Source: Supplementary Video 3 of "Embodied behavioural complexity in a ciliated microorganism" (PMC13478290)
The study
The authors film freely moving Pterosperma sp., a single-celled marine alga with a cell body about 10 µm long and four very long cilia (about 67 µm) that can bundle and act as one. They trace the cilium or bundle in each frame and relate its shape to whole-cell behaviour.

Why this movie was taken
It illustrates how beating is broken down in different behavioural states. Top right: unlabelled live cell, differential interference contrast, 40x objective; such recordings were made at 1000 frames per second. Scale bar 20 µm. Left: nine stacked heatmaps of wavelet power (dark blue low, red high), frequency f against time in ms, for Chebyshev shape modes 1 (bottom) to 9 (top); white curves sketch each mode, from simple to wavier shapes. Bottom right: heatmap of normalised power (blue low, yellow high) against wavenumber k and frequency f; a red dot marks the current ciliary dynamics, and a red trace is also drawn in the last frame. The time axis spans 600 ms at the start and 2000 ms at the end, so there appears to be more than one sequence.

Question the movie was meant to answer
How do the shape and frequency of ciliary beating change over time as a cell behaves, and where does this place it in f-k space?

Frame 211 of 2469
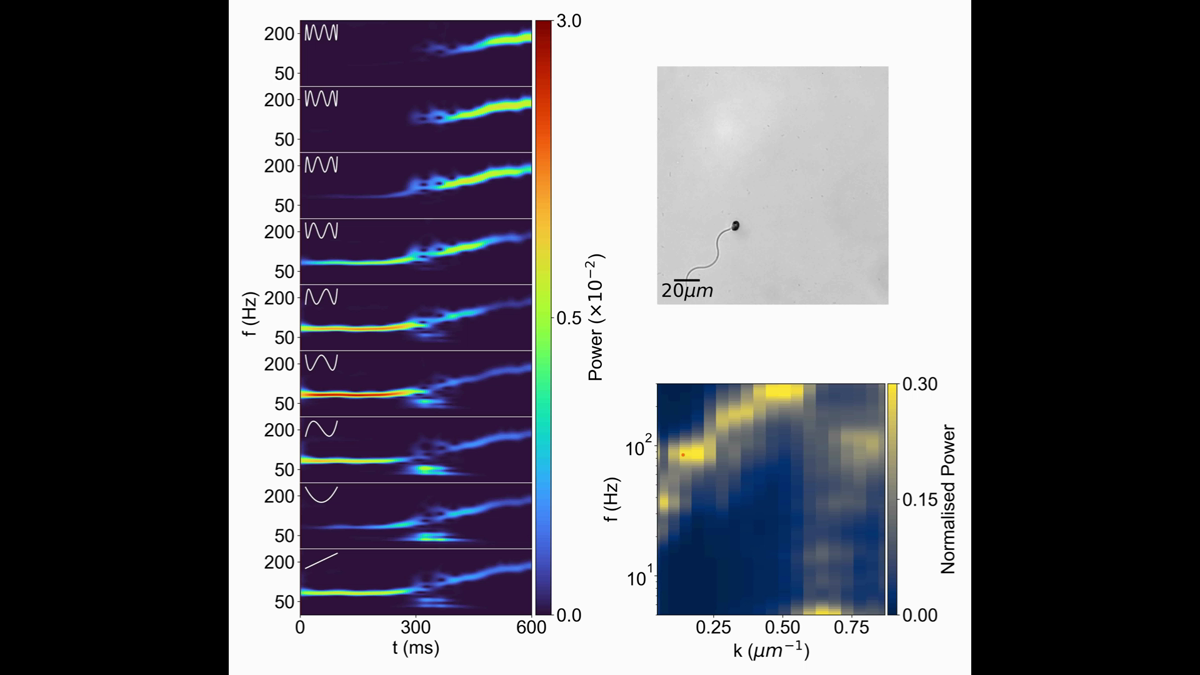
Pterosperma is a single-celled alga that swims with four cilia, each several times longer than its roughly 10 µm body. In eukaryotic cilia generally, dynein motors slide the axoneme's microtubule doublets against one another, and regulating that sliding turns it into travelling bends that push on the water. Here the cilia lie together as what looks like one filament, so the bundle probably beats as a single synchronised propulsor. The experiment asks whether the cell changes behaviour by retuning this one machine, shifting its beat frequency and bend wavelength together.

At this moment the cell is in a regular, long-wave beat. The bundle carries just over one smooth, broad undulation, and the dot sits in a high-power patch near 85 Hz and k of about 0.14 µm⁻¹. Read as 2π/λ, that is a wavelength near 45 µm, which fits the visible bends.

The spectra already cover the whole 600 ms sequence. A steady rhythm at roughly 80–85 Hz, strongest in modes 4 and 5, lasts about 250 ms. It breaks up around 300 ms with brief slower components near 50 Hz, then climbs toward 190 Hz as power moves into modes 7–9. Calcium signalling, which reshapes beating in other algae, could drive such a switch, but it is not measured here. One frame cannot show the swimming direction.

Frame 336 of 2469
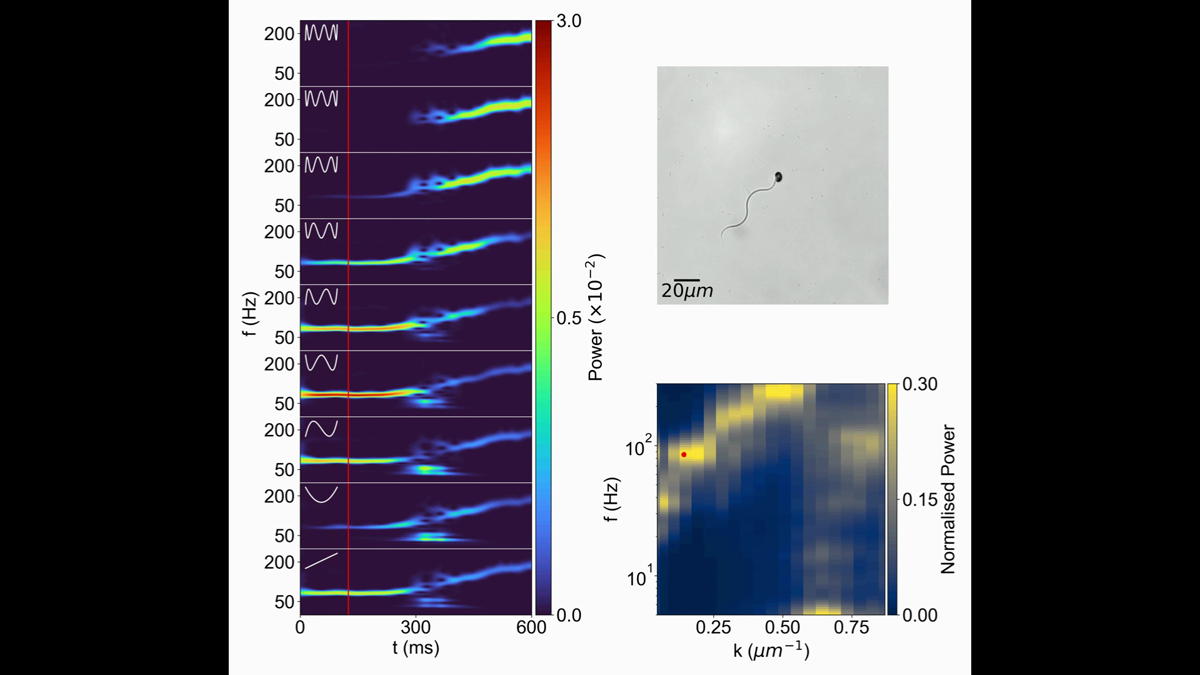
The cell is swimming body-first, with the ciliary bundle trailing and pushing from behind. Over about 125 ms the body advances roughly 50 µm on a nearly straight path, so it moves at about 400 µm/s, or some 40 body lengths per second.

Its beat stays tuned throughout. The dot holds at the same frequency and wavenumber, and the spectra keep one narrow band at roughly 80–85 Hz, still strongest in modes 4 and 5. That is about ten beats, each carrying the cell about 5 µm. A wavelength near 45 µm implies a wave speed around 3.7 mm/s, so the cell advances at only about a tenth of it, as expected for a slender filament slipping through viscous water.

The bends probably travel from base to tip, driving the body the opposite way, but these frames are too widely spaced to follow a crest. The cilia stay together as one filament, consistent with a stable, synchronised forward-swimming state.

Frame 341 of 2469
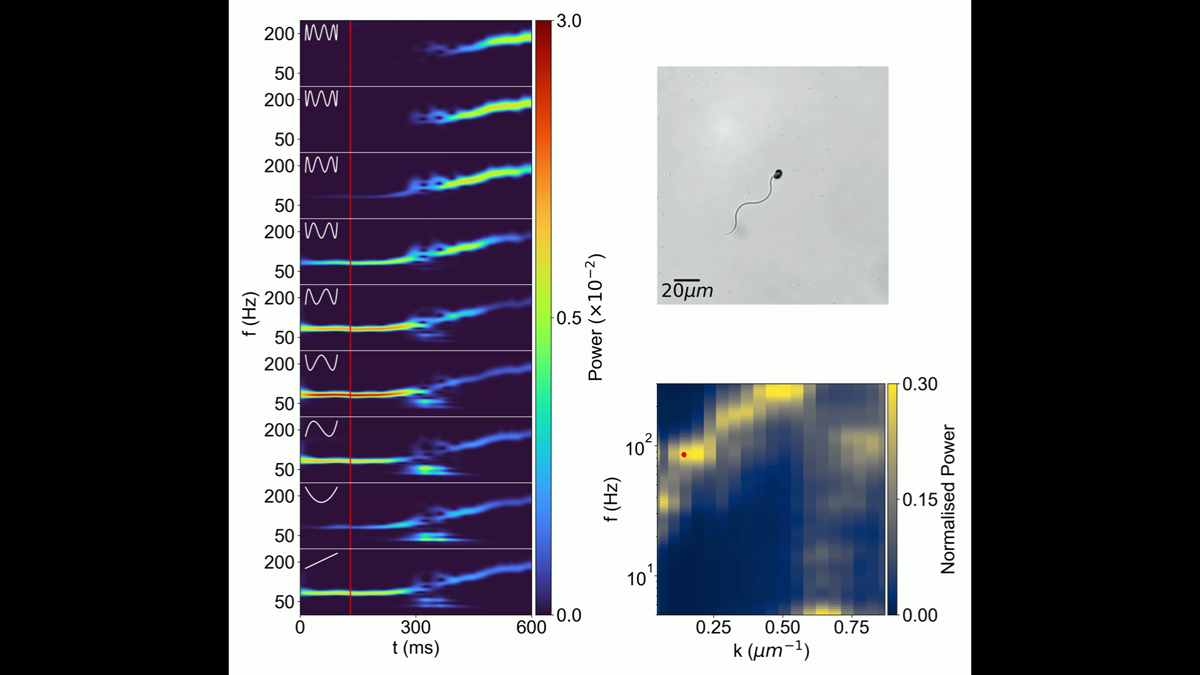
The bundle is sending its bends from the cell body toward the free tip, which supports the earlier guess about wave direction. The interval is only about 5 ms, or 0.4 of a beat at the measured rhythm. In that time a bend crest slid roughly 13–14 µm tipward while the body moved about 2 µm the other way. Had the wave run from tip to base, these bends would have needed a beat near 120 Hz to reach the same shape, and the spectra show no band there at this moment.

This is the expected mechanics of a pusher: backward-moving bends push water behind the cell, and the reaction drives the body forward. Dynein activity is presumably switching sides along each axoneme in sequence, starting near the base. The bends reach the tip at nearly full height and the bundle remains one filament, so force is probably generated along its whole length. Beat frequency and wavenumber have not changed.

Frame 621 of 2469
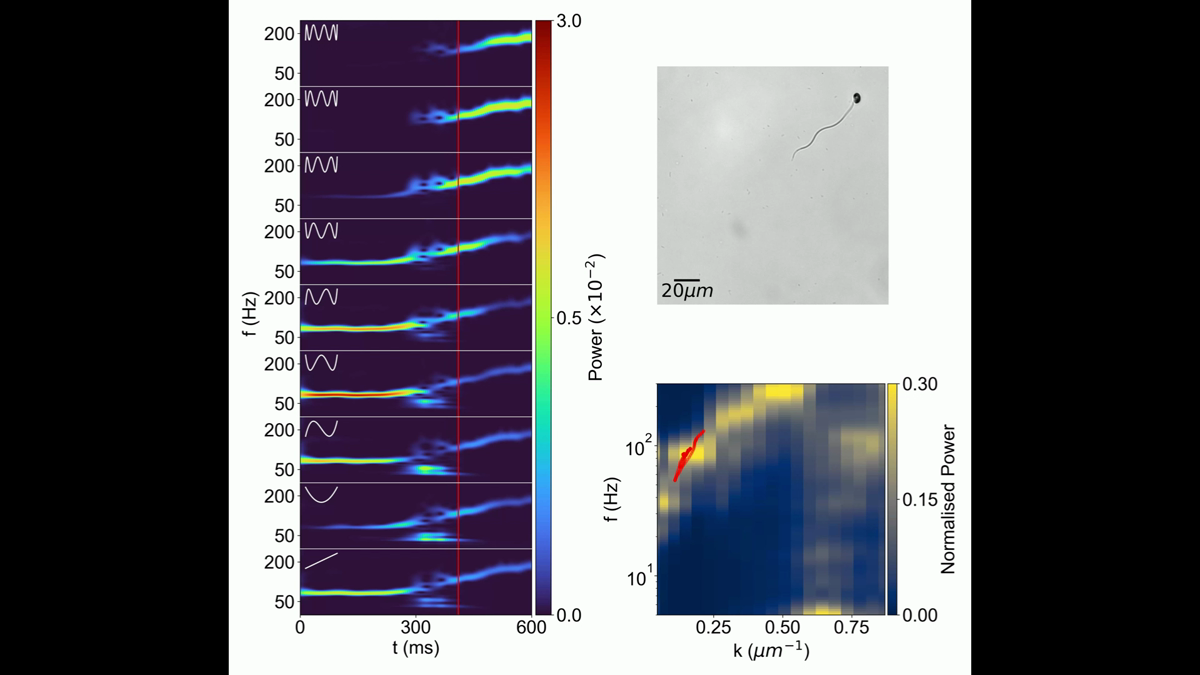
The cell is leaving its steady forward gait: it damps the large bends, then restarts with a faster, finer beat. It keeps swimming at about 400 µm/s until near 270 ms, slows to roughly 280 µm/s as the rhythm breaks up, and averages only about 110 µm/s over the last 50 ms. Near 365 ms the bundle is almost straight; by 410 ms it carries shallow, shorter waves, with power shifted into modes 7 and 8.

During this switch the cilia briefly come apart near their base. At about 304, 329 and 354–364 ms the strands part just beyond the body into a slit several micrometres long, then close again, while the outer bundle stays joined. Such gaps were not seen in the steady beat, so the four cilia probably fall out of step at the base as each changes its rhythm.

The f–k trace rises slightly, dips to about 53 Hz and k of 0.11 µm⁻¹, then climbs to about 130 Hz and 0.22 µm⁻¹ (wavelength near 29 µm). Frequency and wavenumber move together, so implied wave speed stays within about 3–4 mm/s. A faster beat therefore does not mean faster swimming: in viscous fluid, thrust depends steeply on bend amplitude, so the shallow bends probably explain the slowing.

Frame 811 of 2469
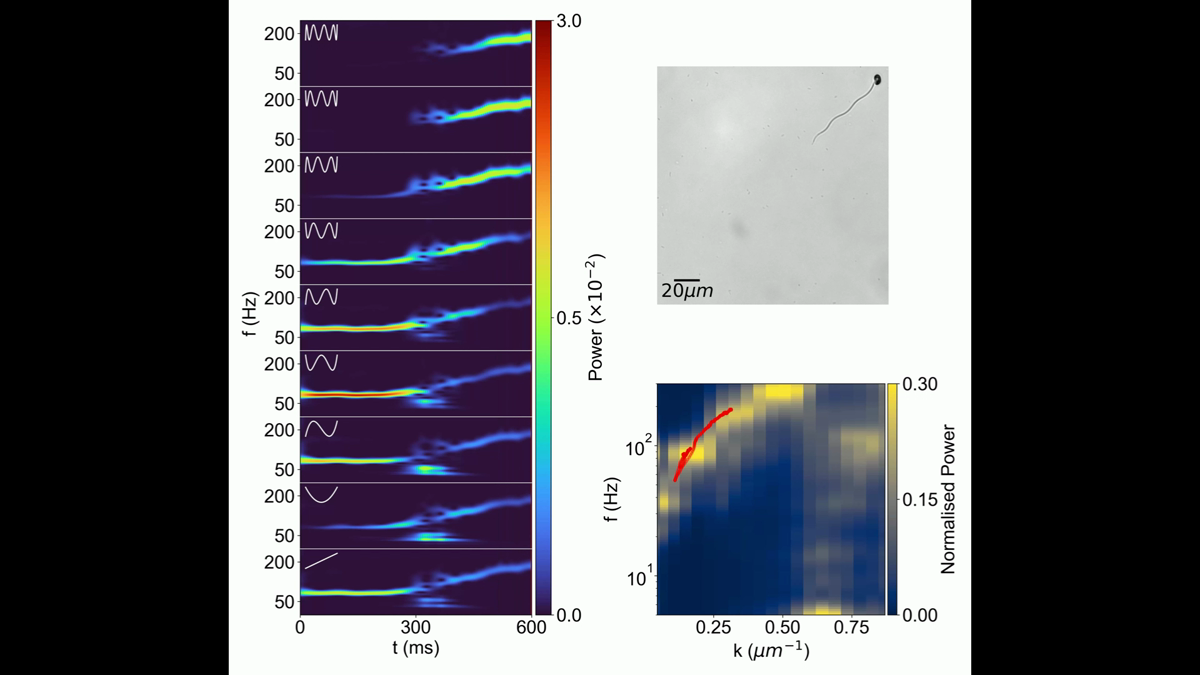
The cell settles into a slow forward gait driven by a fast, fine ripple. From about 410 to 600 ms, when this sequence ends, the beat rises from 130 to roughly 190 Hz and the wavelength shortens from 29 to about 20 µm. Most of the climb comes before 500 ms, then it slows. Power fades from the middle modes and concentrates in modes 8 and 9, as more bends fit along the bundle.

Wave speed stays near 3.8 mm/s, and swimming holds at about 115 µm/s, some 0.7 µm per beat. For shallow waves, drag theory ties swimming speed to wave speed and the square of bend slope. Steady values of both therefore suggest that the ripples become shallower as they shorten. Small bends require less microtubule sliding per beat, which may let dyneins sustain this frequency.

The body still leads, and the successive shapes fit base-to-tip waves at the measured frequency. The cilia now stay together along their whole visible length, so the basal gaps belonged to the switch itself rather than to the new gait. No reversal or reorientation accompanies it.

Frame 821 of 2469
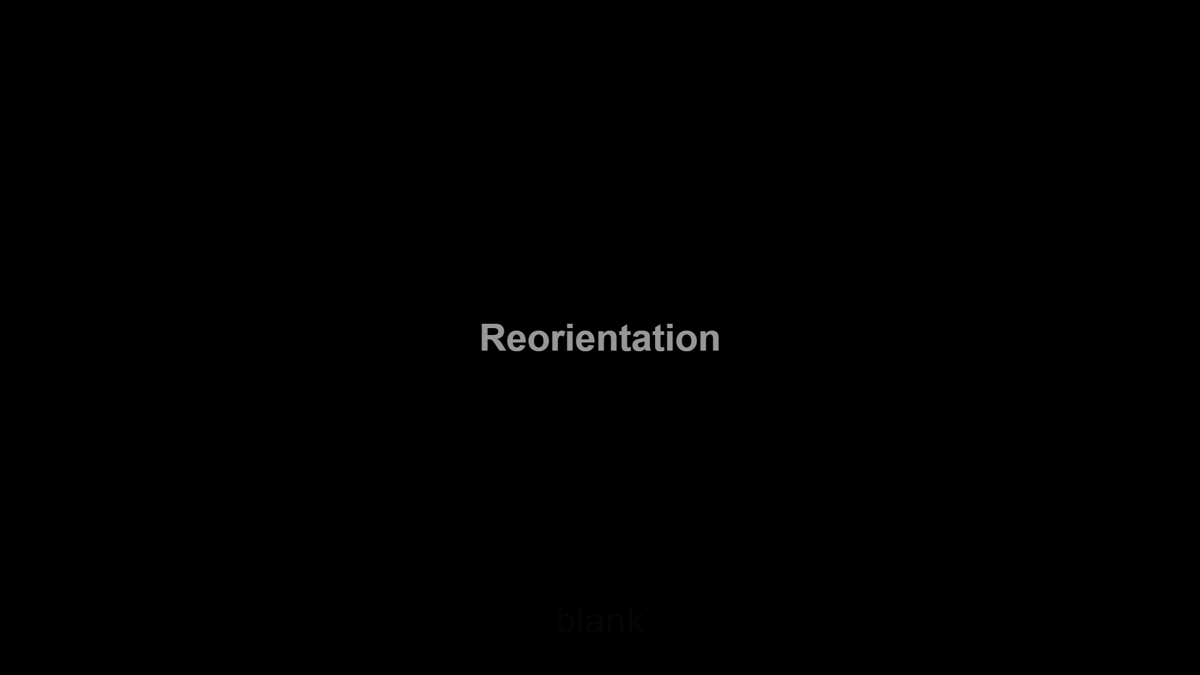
No cell is visible here: a title card, "Reorientation", closes the forward-swimming sequence and introduces another behaviour. The fast ripple near 190 Hz was still running when that sequence ended, so its later fate is unknown, and the cell shown next need not be the same one.

The title poses a different mechanical problem. At this size viscosity overwhelms inertia, so a cell stops turning almost as soon as its cilia stop producing torque. A symmetric travelling wave pushes sideways about equally in both directions over each beat, which fits the nearly straight path seen earlier. To turn, the cell must break that symmetry, probably by holding an average curve in the bundle, making one large slow bend, or spreading the cilia apart. In other algae, calcium can trigger such changes in ciliary beating. A slow, large bend should show up as low-frequency power in the simpler shape modes, which the next sequence can test.

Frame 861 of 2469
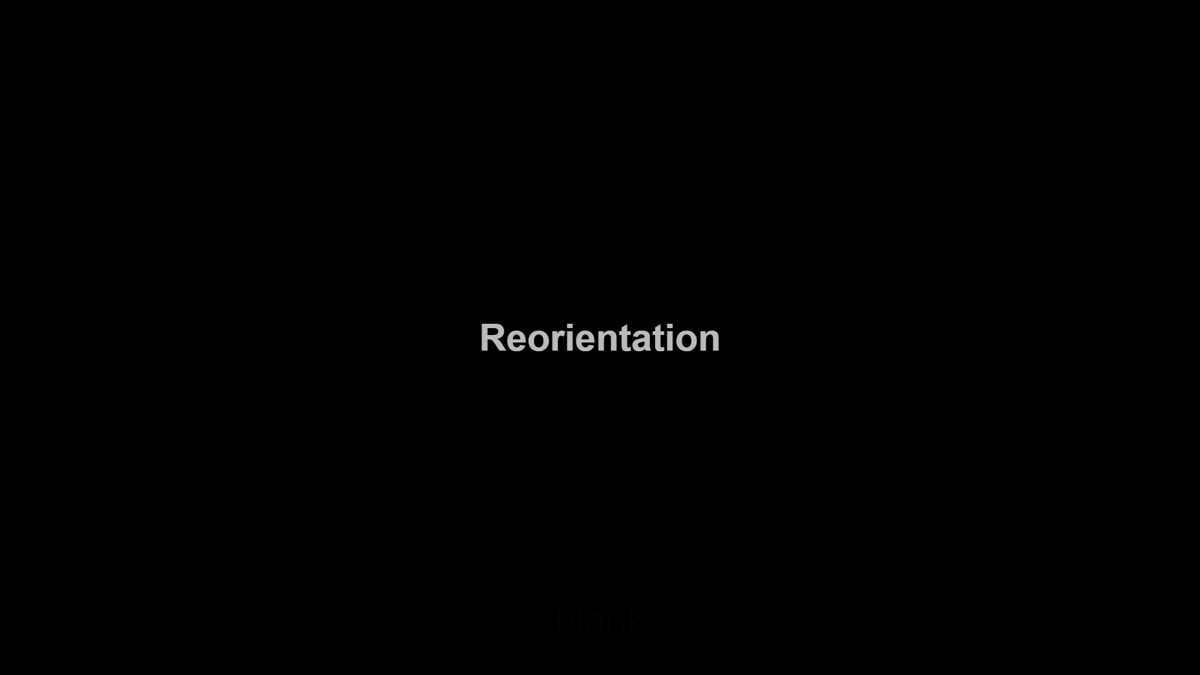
The cell is still out of view behind the "Reorientation" title, so this interval shows nothing about how Pterosperma turns. It also adds no time to the cell's record, and the fast ripple near 190 Hz remains the last observed state.

One refinement to the earlier prediction: the ways of turning would leave different traces. A bend that forms and relaxes should give brief low-frequency power in the simple shape modes. A curve held steady under an ongoing beat has almost no frequency of its own, so wavelet power could miss it and it would have to be read from the shape of the cilia. If the cilia spread apart, a single traced curve would no longer describe all four. The live cell and the spectra therefore need to be read together when the next sequence begins.

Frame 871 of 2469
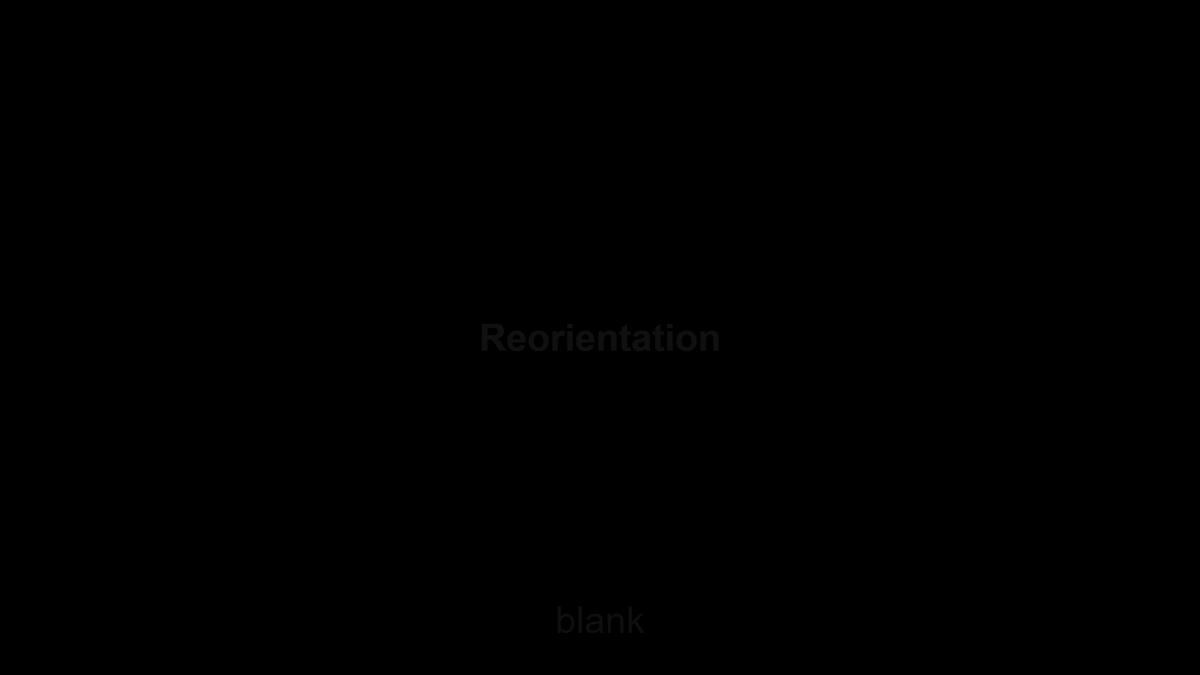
Pterosperma is still not shown. The "Reorientation" title only fades out, so this interval is an edit between recordings and says nothing about the cilia stopping, turning or changing their beat. The ripple near 190 Hz in the forward-swimming sequence remains the last measured state, and the ideas about how the cell turns are untested.

When the cell reappears, the most telling evidence will be the order of events. If the bundle bends to one side before the body axis rotates, asymmetric ciliary force is probably driving the turn. If the body rotates while the bundle keeps a symmetric beat, outside flow or rotation out of the focal plane would become more likely.

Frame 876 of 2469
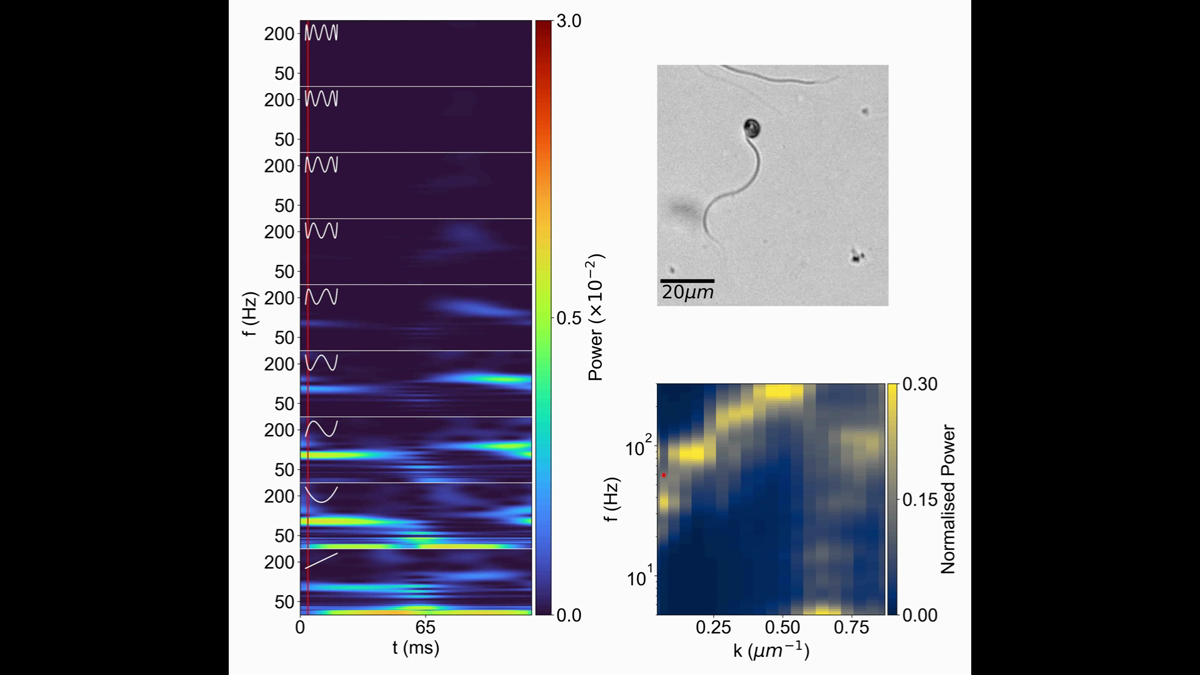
The new recording opens with a Pterosperma cell whose cilia are held together and thrown into one large S-shaped wave, with two opposing bends of similar size. No turn is visible yet, and only about 4 ms have elapsed, so whether it is swimming cannot be judged.

The spectra for the full sequence, about 120 ms, show what is coming. A fast beat, near 100–105 Hz, dominates modes 2 and 3 until about 50 ms, breaks up, then returns faster, near 135–140 Hz, from about 70 ms, mainly in modes 3 and 4. A much slower component, around 10 Hz or below, runs through modes 1 and 2. This fits the predicted slow, simple bending, though so short a record holds few slow cycles. The dot, near 60 Hz and k of 0.07 µm⁻¹, lies between the fast and slow patches and may blend them.

Dynein activity is probably being biased toward one side, superimposing a slow curve on the beat. Long filaments at the field's edge, probably a neighbour's cilia, could also disturb the cell through flow.

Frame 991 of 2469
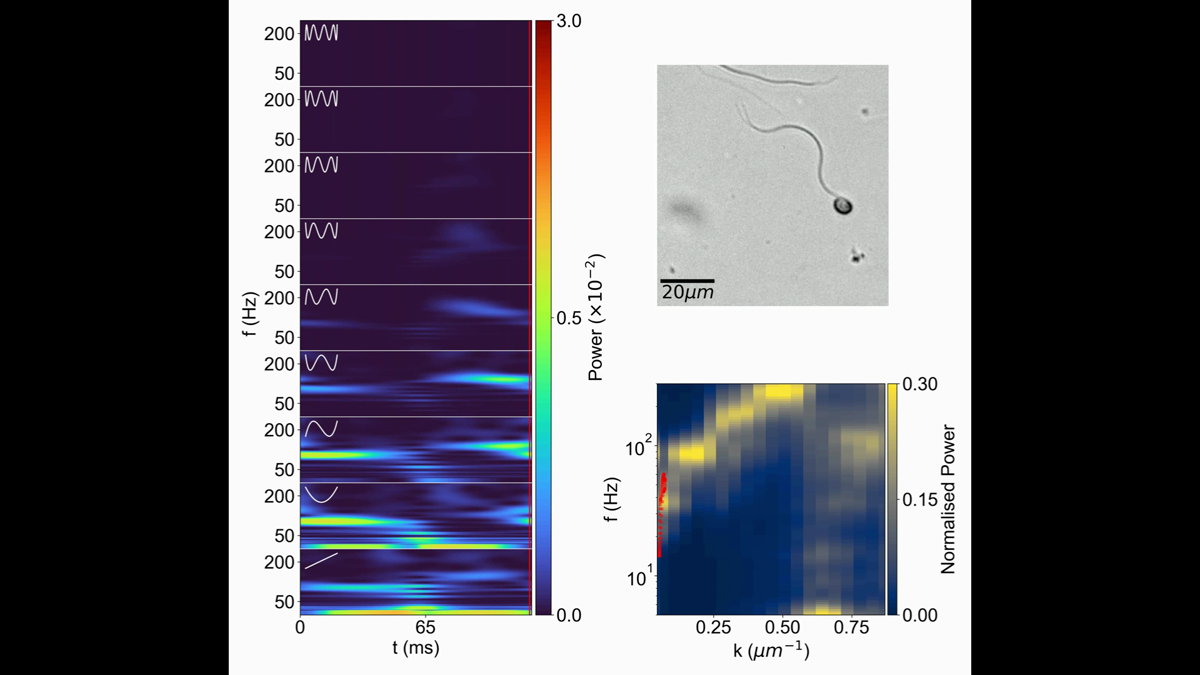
Pterosperma turns by throwing the base of its bundle into one large hook, holding it, then sending that bend toward the tip. The cell swims body-first at about 500 µm/s until about 34 ms, coming within a micrometre or two of the neighbouring filament. By 44 ms the bundle curls around the body, which has swung round and been drawn back about 6 µm. This curl is then held almost still until about 69 ms. As the bend moves out and unrolls, the body shoots off about 21 µm in 15 ms, near 2 mm/s at its fastest. It leaves at about 0.7 mm/s on a heading roughly 125–130° from the old one, with the bundle trailing again.

The f–k trace falls to about 15 Hz at k near 0.05 µm⁻¹, a wavelength longer than the cilia, so one held bend replaces the wave train. The beat then returns near 135–140 Hz. Dyneins probably stay biased to one side near the base before alternation resumes.

The hook precedes the new heading, favouring ciliary steering over outside flow. Contact with the neighbouring filament may have triggered it; in another alga, Pyramimonas octopus, touching one flagellum is enough to trigger a sudden change of beat [PMC7616082]. The bundle's tip now forks, showing that its cilia can separate slightly.

